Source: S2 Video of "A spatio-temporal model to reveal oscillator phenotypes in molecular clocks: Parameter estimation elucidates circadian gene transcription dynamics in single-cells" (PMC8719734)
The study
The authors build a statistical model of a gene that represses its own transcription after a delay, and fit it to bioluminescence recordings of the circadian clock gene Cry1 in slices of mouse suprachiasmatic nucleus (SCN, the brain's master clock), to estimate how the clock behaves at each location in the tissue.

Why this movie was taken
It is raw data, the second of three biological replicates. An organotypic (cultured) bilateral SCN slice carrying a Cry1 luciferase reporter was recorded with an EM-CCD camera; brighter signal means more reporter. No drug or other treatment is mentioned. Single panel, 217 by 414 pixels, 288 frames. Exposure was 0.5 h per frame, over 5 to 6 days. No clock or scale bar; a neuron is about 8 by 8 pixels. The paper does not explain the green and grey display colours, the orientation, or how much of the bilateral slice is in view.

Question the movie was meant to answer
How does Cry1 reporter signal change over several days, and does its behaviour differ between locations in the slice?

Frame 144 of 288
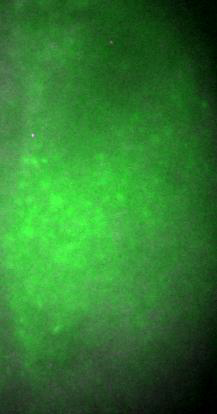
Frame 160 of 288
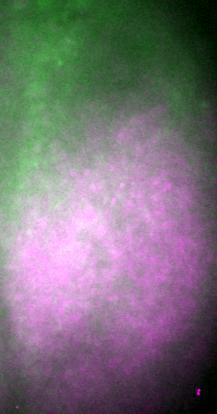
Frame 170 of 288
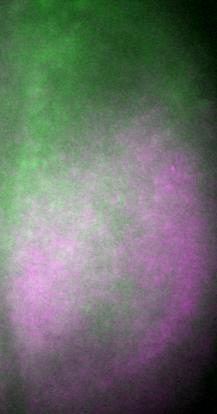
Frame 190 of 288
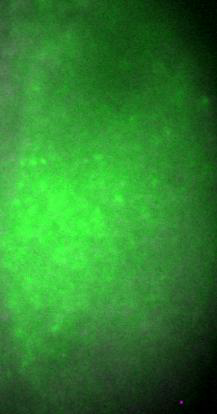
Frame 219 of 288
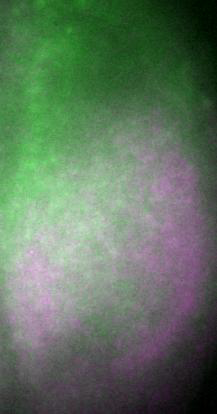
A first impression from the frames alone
The same few cells appear to switch on first in the second component in several cycles. The notes treat the early points as staggered activation within single troughs. Across the contact sheets, a near-identical constellation stands out before the surrounding tissue at frames 140, 230 and 279. Some of its members are faint at 132 and 181, and possibly at 91. Frames 132, 181, 230 and 279 are about one cycle apart. By 148, 197, 238 and 288 the points have lost contrast against neighbours that have brightened. Positions match to about half a cell between 140 and 230, allowing for slow downward drift. If the signal is a neuronal activity reporter (inference), individual neurons hold a stable early phase inside a later neighbourhood. That would be fine structure beneath the smooth regional wave, and these cells could be pacemaker-like leaders or early followers of an unseen input. A simpler reading is that they carry more sensor and so cross visibility first at the same phase.

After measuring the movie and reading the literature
Same few cells brighten early on several days
In one cultured slice of the brain's clock, the same five cell-sized spots brighten in the green channel ahead of the tissue around them in four of five daily cycles measured, usually by about an hour or less, while other spots are repeatedly late.

What could not be tested comes first: there is no depth information, no cell identification, no manipulation and no unclipped raw image. Driving of neighbours is untested.

The movie carries two rhythms. Magenta is Cry1-luciferase. Green has the same 24 h period but peaks about 6 h earlier. The paper passages read do not explain green; a neuronal calcium sensor is likely from its timing and this laboratory's methods, but that is inference.

The reader's points are real. After drift correction, five small green spots recur at the start of the daily rise. Four mostly stay within 1-3 pixels; B creeps about 6 pixels, nearly one cell width.

Are they early or just brighter? Half-rise times lead the surround in 13 of 15 cell-cycles, but by at least half an hour in only 9 of 15, and in only 4 of 10 in the two unclipped cycles. A and C are the clear cases there, at 1.3 and 1.7 h in cycle 2. A stricter test compares each spot at equal surround brightness on the rise and on the fall, which cancels any fixed difference in sensor or display. It is higher on the rise in 20 of 20 cell-cycles for cycles 2-5, but in cycle 1 only D and E are clear. At independently found coordinates, 3 of the 5 pass in all five cycles. Bright spot F does not behave this way.

Some results go against the claim. Tracking the local maximum reverses A and C in cycle 5, when they are clipped, leaving 23 of 25 in favour. The five were chosen because they looked early. The fair test picks spots in even cycles and scores odd ones: 12 of 12 early spots keep their sign here, 10 of 10 in S1 (one barely) and 9 of 10 in S3.

They are not a special class. Of 126 spots, 6 are early in all five cycles and 11 late in all five. Falls differ little, so 'earlier onset' is safer than 'earlier phase'. The disappearance near later peaks is mostly clipping. A daily focus shift remains possible, although contrast outside the bumps is fairly flat and bumps come at different times in different spots.

The paper maps Cry1 only. Stable cell-level phase scatter in SCN slices is known, and VIP neurons rise early and sharply in calcium. What is left is a modest new example: named single spots keeping an early onset in four cycles of one slice.

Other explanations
(1) Daily focus, sideways shift or local misregistration, ~15%. For: a small daily wobble in drift, B's local movement, and a red/blue dipole at the static point (197,92). Against: most strong red spots are blobs, not dipoles; contrast outside the bumps is fairly flat (A ~15-20, F ~15-18). Not excluded without z data.
(2) Same timing but brighter cell, or clipping/display curve, ~7% as the sole cause of the early rise. For: the cells are also brighter between peaks; cycle 3 is clipped in some frames in all five; unclipped half-rise leads reach 0.5 h in only 4 of 10. Against: a fixed relation of spot to surround gives no rise/fall difference, yet 20 of 20 are positive in cycles 2-5, including unclipped cycle 2 (0.11-0.23), while bright F is not consistent. Clipping does explain most of the late contrast loss.
(3) Different cells on different days, ~3%; mainly a concern for B.
(4) Leaders that drive their neighbours: a subset of the best explanation, untested. Late spots are at least as common (11 v 6), as ordinary scatter predicts.
(5) Sharper rise rather than a whole-cycle shift: compatible with the best explanation. Fall leads run only from -0.5 to 0.7 h, so 'earlier onset' is the safe wording.

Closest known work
Nearest opened: PMC7341843 (passages). Same: SCN slices with GCaMP6f and Cry1-luc; VIP cells are early in calcium with a sharper rise, VIP Cry1 peaks ~1.8 h before VPAC2. Differs: class averages and regional clusters. Left as new here: only that named single spots keep an early onset against their own surround over four cycles in this slice.
PMC5562299 (opened, passages): single-cell calcium and PER2 peak times mapped in slices. Same: cell-level scatter. Differs: no repeated-cycle comparison with neighbours in the passages read.
PMC3017566 (opened, passages): cell-like PER2::LUC regions span ~3.8 h in horizontal slices; phase differences described as stable and non-random. Differs: reporter, regional emphasis.
PMC4159586 (opened, passages): states that individual cells in intact slices are precise from cycle to cycle.
PMC3666084 (opened, passages): GCaMP3 with Cry1-luc slices, single-cell rasters.
PMC11217450 (opened, passages): two-photon calcium in thousands of SCN neurons, variable transition timing.
PMC11918361 (opened, passages): SCN neurons not all in phase.
PMC5290527, PMC3162606: search results only, not opened.

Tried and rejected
Half-rise leads as the only test: rejected, since random positions also repeat between cycles (r 0.33-0.53) and medians are near 0 for all spots. Excess (core minus annulus) lead: 1.4-4.0 h in cycles 2-3 but -1.75 to 5.4 h in cycle 1, too noisy to quote as the lead. Peak-normalised timing in the late cycles: rejected for clipping; equal-level rise/fall used instead. F tested as an early cell: not consistent (0.10 in cycle 2, -0.13 in cycle 3). Cry1 lead at A-E: none clear; X has one. Focus and drift checked by local-maximum tracking (23 of 25, two reversals) and contrast through the day; not excluded. A first registration script failed and was rewritten.

